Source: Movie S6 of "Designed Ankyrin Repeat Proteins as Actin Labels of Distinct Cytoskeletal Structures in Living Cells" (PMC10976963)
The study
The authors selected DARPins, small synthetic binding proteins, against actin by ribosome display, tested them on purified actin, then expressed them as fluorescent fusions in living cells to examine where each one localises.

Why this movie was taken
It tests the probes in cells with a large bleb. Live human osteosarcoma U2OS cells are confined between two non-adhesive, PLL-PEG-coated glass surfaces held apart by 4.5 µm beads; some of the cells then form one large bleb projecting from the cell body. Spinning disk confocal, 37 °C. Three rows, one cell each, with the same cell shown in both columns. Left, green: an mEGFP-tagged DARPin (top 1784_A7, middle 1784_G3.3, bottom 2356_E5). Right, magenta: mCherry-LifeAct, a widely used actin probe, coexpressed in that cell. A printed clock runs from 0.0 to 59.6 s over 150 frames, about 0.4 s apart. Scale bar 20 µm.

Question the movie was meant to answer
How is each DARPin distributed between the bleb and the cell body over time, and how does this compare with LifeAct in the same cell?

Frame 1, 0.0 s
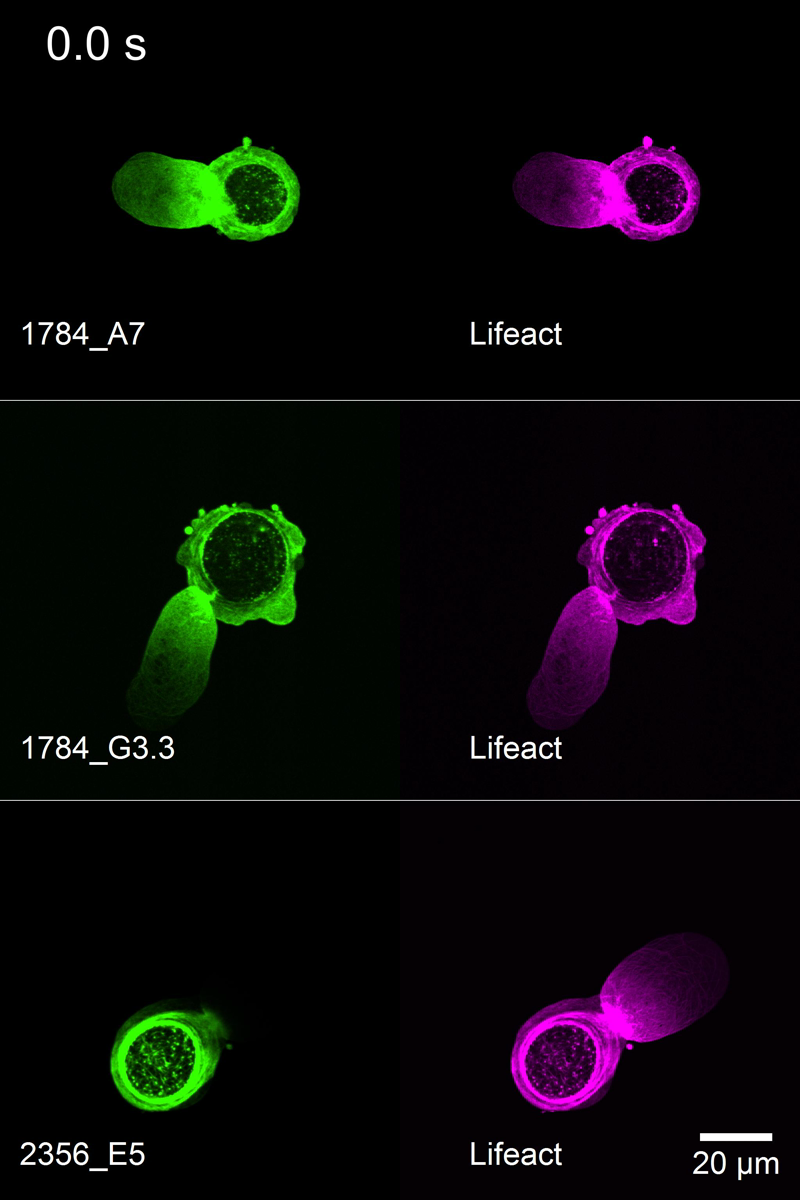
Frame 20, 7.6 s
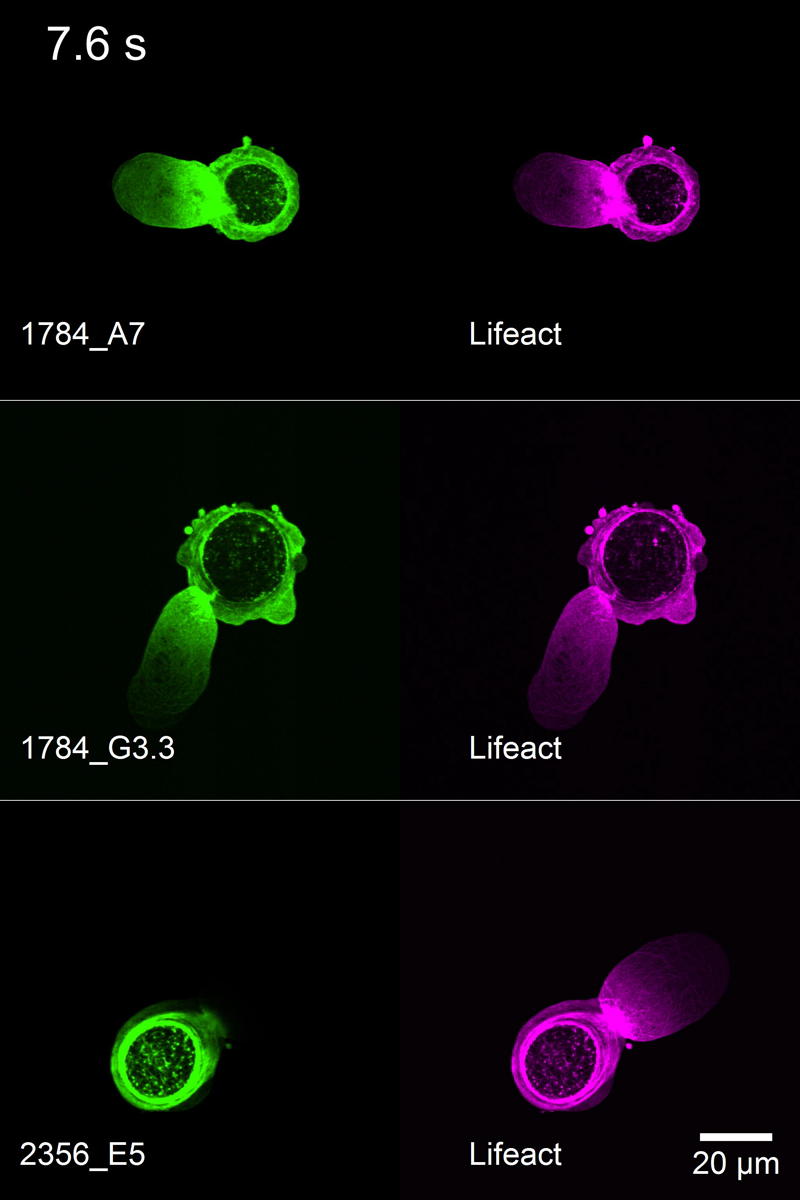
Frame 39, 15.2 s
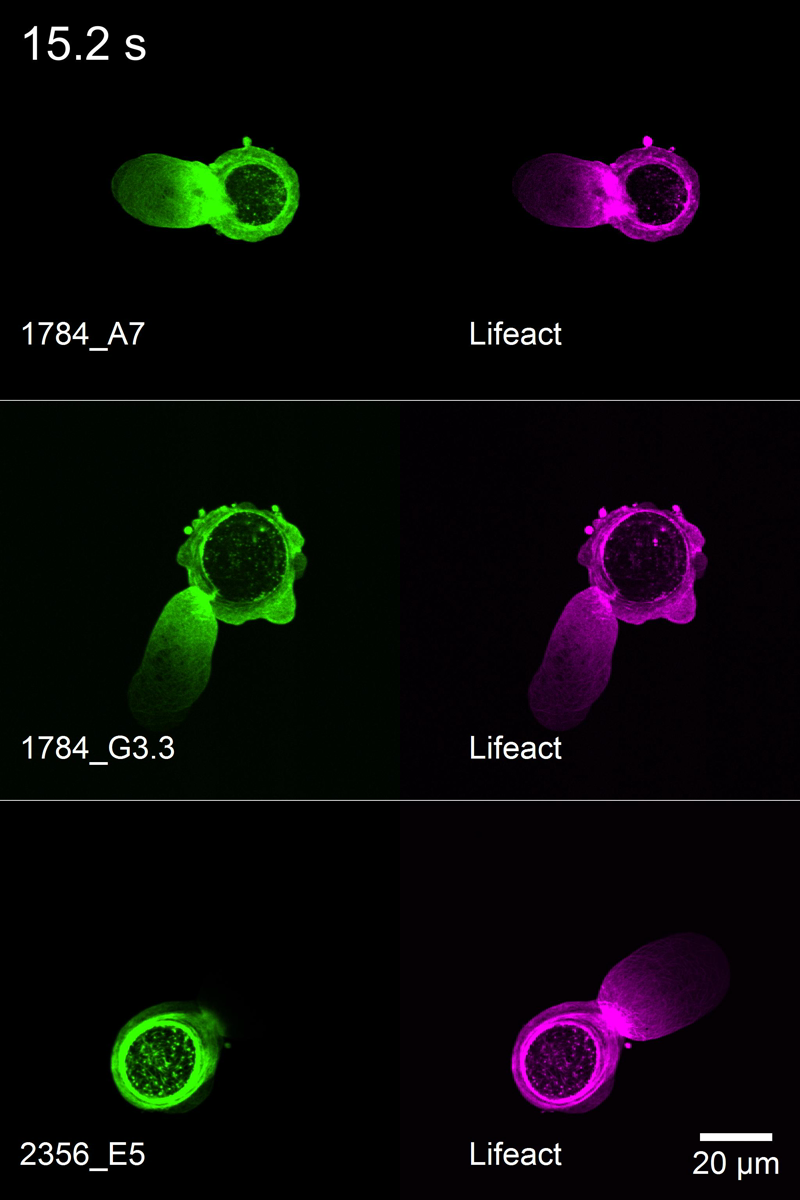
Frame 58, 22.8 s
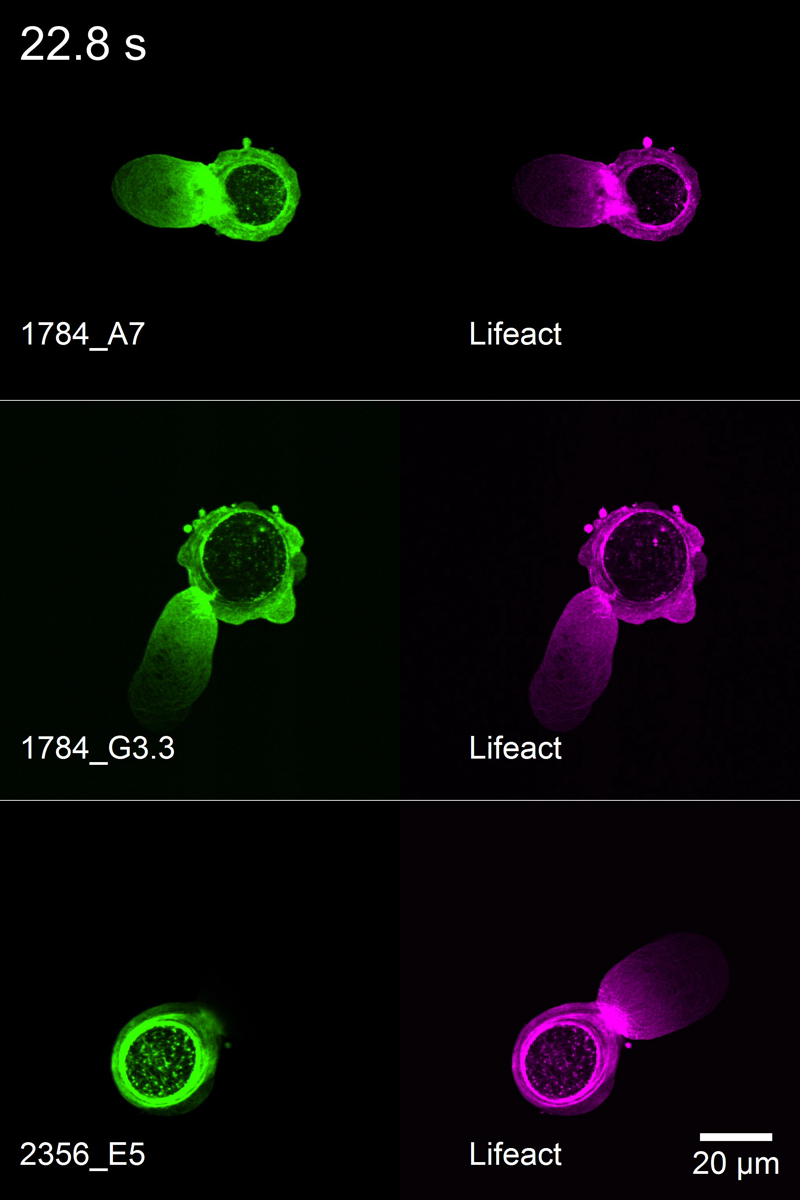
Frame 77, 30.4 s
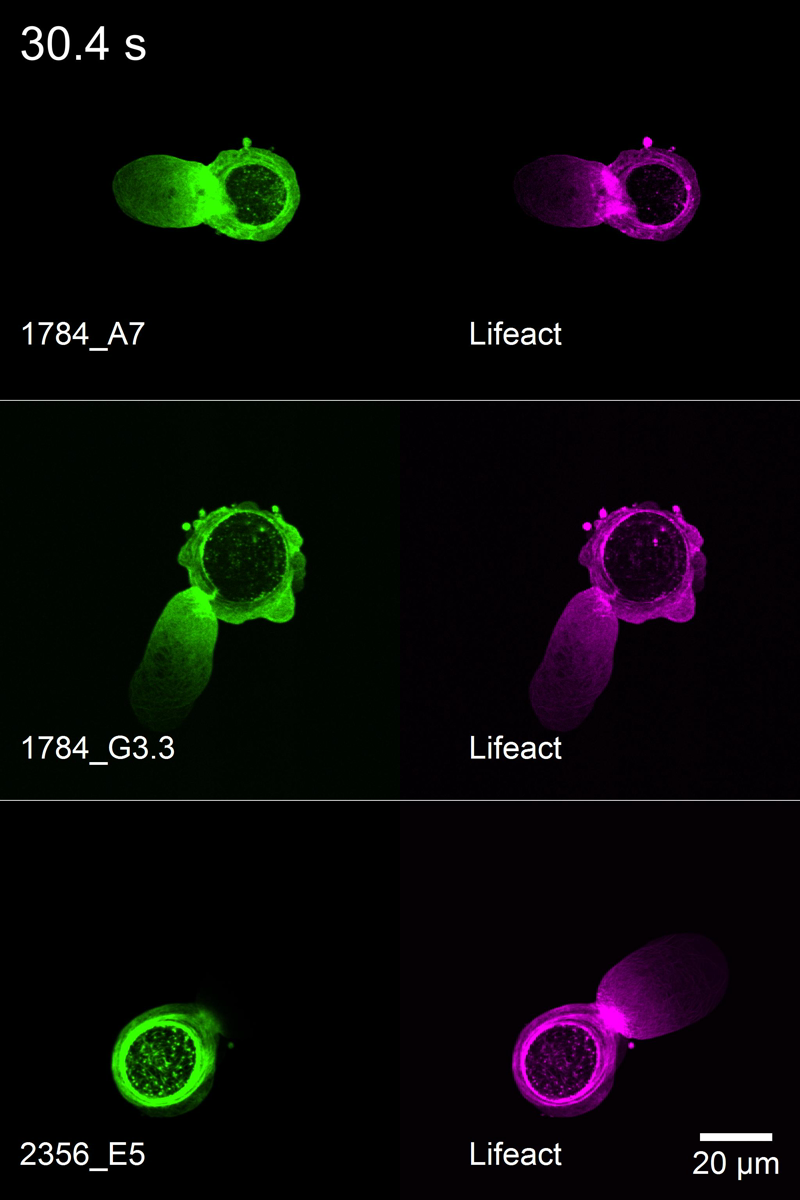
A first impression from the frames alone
2356_E5 is kept out of a bleb whose actin LifeAct shows clearly, and the boundary lies at the neck. Seen: LifeAct labels the bleb and is strongest at the neck. 2356_E5 labels the body's ring of bundles and the disc puncta, falls away within a few micrometres at the neck, and does not fill the bleb in 59.6 s. The mismatch is largest where LifeAct is densest, so actin density alone does not explain it. Inference: the probe may report filament age, conformation, decoration by other proteins, or its own slow exchange with little free pool. This would make it a marker of a cortical subset and not of total actin.

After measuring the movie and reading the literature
A slow actin probe misses a flowing bleb
In the one cell filmed, a synthetic actin-binding protein that exchanges slowly on actin is almost absent from a large bleb whose actin a faster probe shows clearly; the paper already reports this, plots it for five cells, and explains this kind of absence by flowing actin carrying slow probes back to the cell body.

What cannot be tested here comes first: nobody stopped the actin flow, bleached the probe or stained the actin independently in a bleb cell. The exclusion is seen; its cause in blebs is inferred.

A confined U2OS cell pushes out one large bleb whose actin shell slides back towards the neck. LifeAct shows that shell throughout. The DARPin 2356_E5 fills the ring around the cell body, thins across the neck and is gone a few micrometres into the bleb. This movie has one such cell. Its bleb/body ratio on display values is 0.005 for E5 and 0.54 for LifeAct, and it does not rise over the minute. The panel's black level is cut to zero; adding back up to 5 grey levels still leaves E5 below 0.05. The other two DARPins shown do label their blebs, at 0.60 and 0.79.

The first reader's claim that the mismatch is greatest where LifeAct is densest does not hold in relative terms. E5 is partly present at the dense neck, and E5/LifeAct keeps falling, from 0.27 just inside the bleb to 0.006 nine micrometres on.

The likely cause is flow. LifeAct features move neckwards at 0.23 µm/s. In spread cells E5 takes 19.5 s to recover by half after bleaching and LifeAct 0.47 s, so E5 would ride several micrometres on actin before exchanging. When actin is frozen in spread cells, E5 moves to the edge (21 cells), so it can bind that actin; this speaks against a fixed filament subset, though the drugs also alter filaments. Three things do not fit neatly: A7 reaches further than LifeAct despite slower recovery; slow exchange alone would leave free probe in the bleb, so the free pool must be small too (model); and the E5 cell flows 2-3 times faster than the A7 and G3.3 cells, so rows are not matched for flow.

None of the finding is new. The paper states it, shows this cell in Figure 7c, plots 5 of 5 cells near zero in Figure 7d, and argues for binding kinetics plus flow. Figures 4 and S14 show the matching absence from lamellipodia. The nearest other paper opened, PMC7688639, describes slow actin-binding domains depleted from dynamic networks. What is left is small: a fall-off of about 1.4-4 µm in one cell, and three flow speeds from three cells.

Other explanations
1. Filament conformation or competition (myosin, cofilin, bundling): about 14% as main cause, more as contributor. For: actin-binding domains can be biased by filament state (PMC7688639); the paper does not exclude it. Against: E5 moves to the edge within seconds of arrest (spread cells). Untested in blebs.
2. Diffusion barrier at the neck: about 3%. For: the neck slows soluble mEos exchange in A375 leader blebs (PMC4522647). Against: A7 and G3.3 label their blebs and LifeAct labels all three; that paper found soluble proteins slightly concentrated in blebs. A barrier alone delays but does not deplete.
3. Display, focus or gain: about 3%. For: zero floor and clipped ring. Against: LifeAct shows the same bleb in focus; a hidden floor of up to 5 levels still leaves bleb/body below 0.05; 5 of 5 cells near zero.
4. Filament age as such: cannot be separated from flow in this movie, because actin near the neck is both older and downstream; arrest in spread cells argues against a fixed age requirement.

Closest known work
PMC10976963 (source, opened): same cell, same result, same explanation. Nearest other paper opened: PMC7688639 (passages): actin-binding domain mutants with slow FRAP are depleted from dynamic actin networks, attributed to turnover and convective flow; it also gives the conformation rival. Differs: utrophin domains, no confined bleb. PMC4522647 (passages): leader blebs whose actin and Eps8 flow to a myosin-rich neck that slows diffusion. Differs: no slow synthetic probe. Not opened: PMC8253594 (abstract in search only: cofilin-1 at leader-bleb necks), and Yamashiro 2019 and Belin 2014, cited by PMC7688639 and not found by my searches. Left as new after these: only the fall-off length in one cell and the three flow speeds.

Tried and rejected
First E5 bleb/body (0.05) included a separator line in the mask; replaced (0.005). First A7 and G3.3 neck positions were too distal; re-set in a check. A single fall-off length of 1.8 µm did not survive a change of fit window and a hidden floor; now given as 1.4-4 µm. E5 movement in the bleb base: speeds scatter 0-0.30 µm/s at few grey levels with compression blocks, so whether E5 there rides the flow is not shown. A simple ranking by FRAP half-time fails for A7 against LifeAct. No repeated frames.

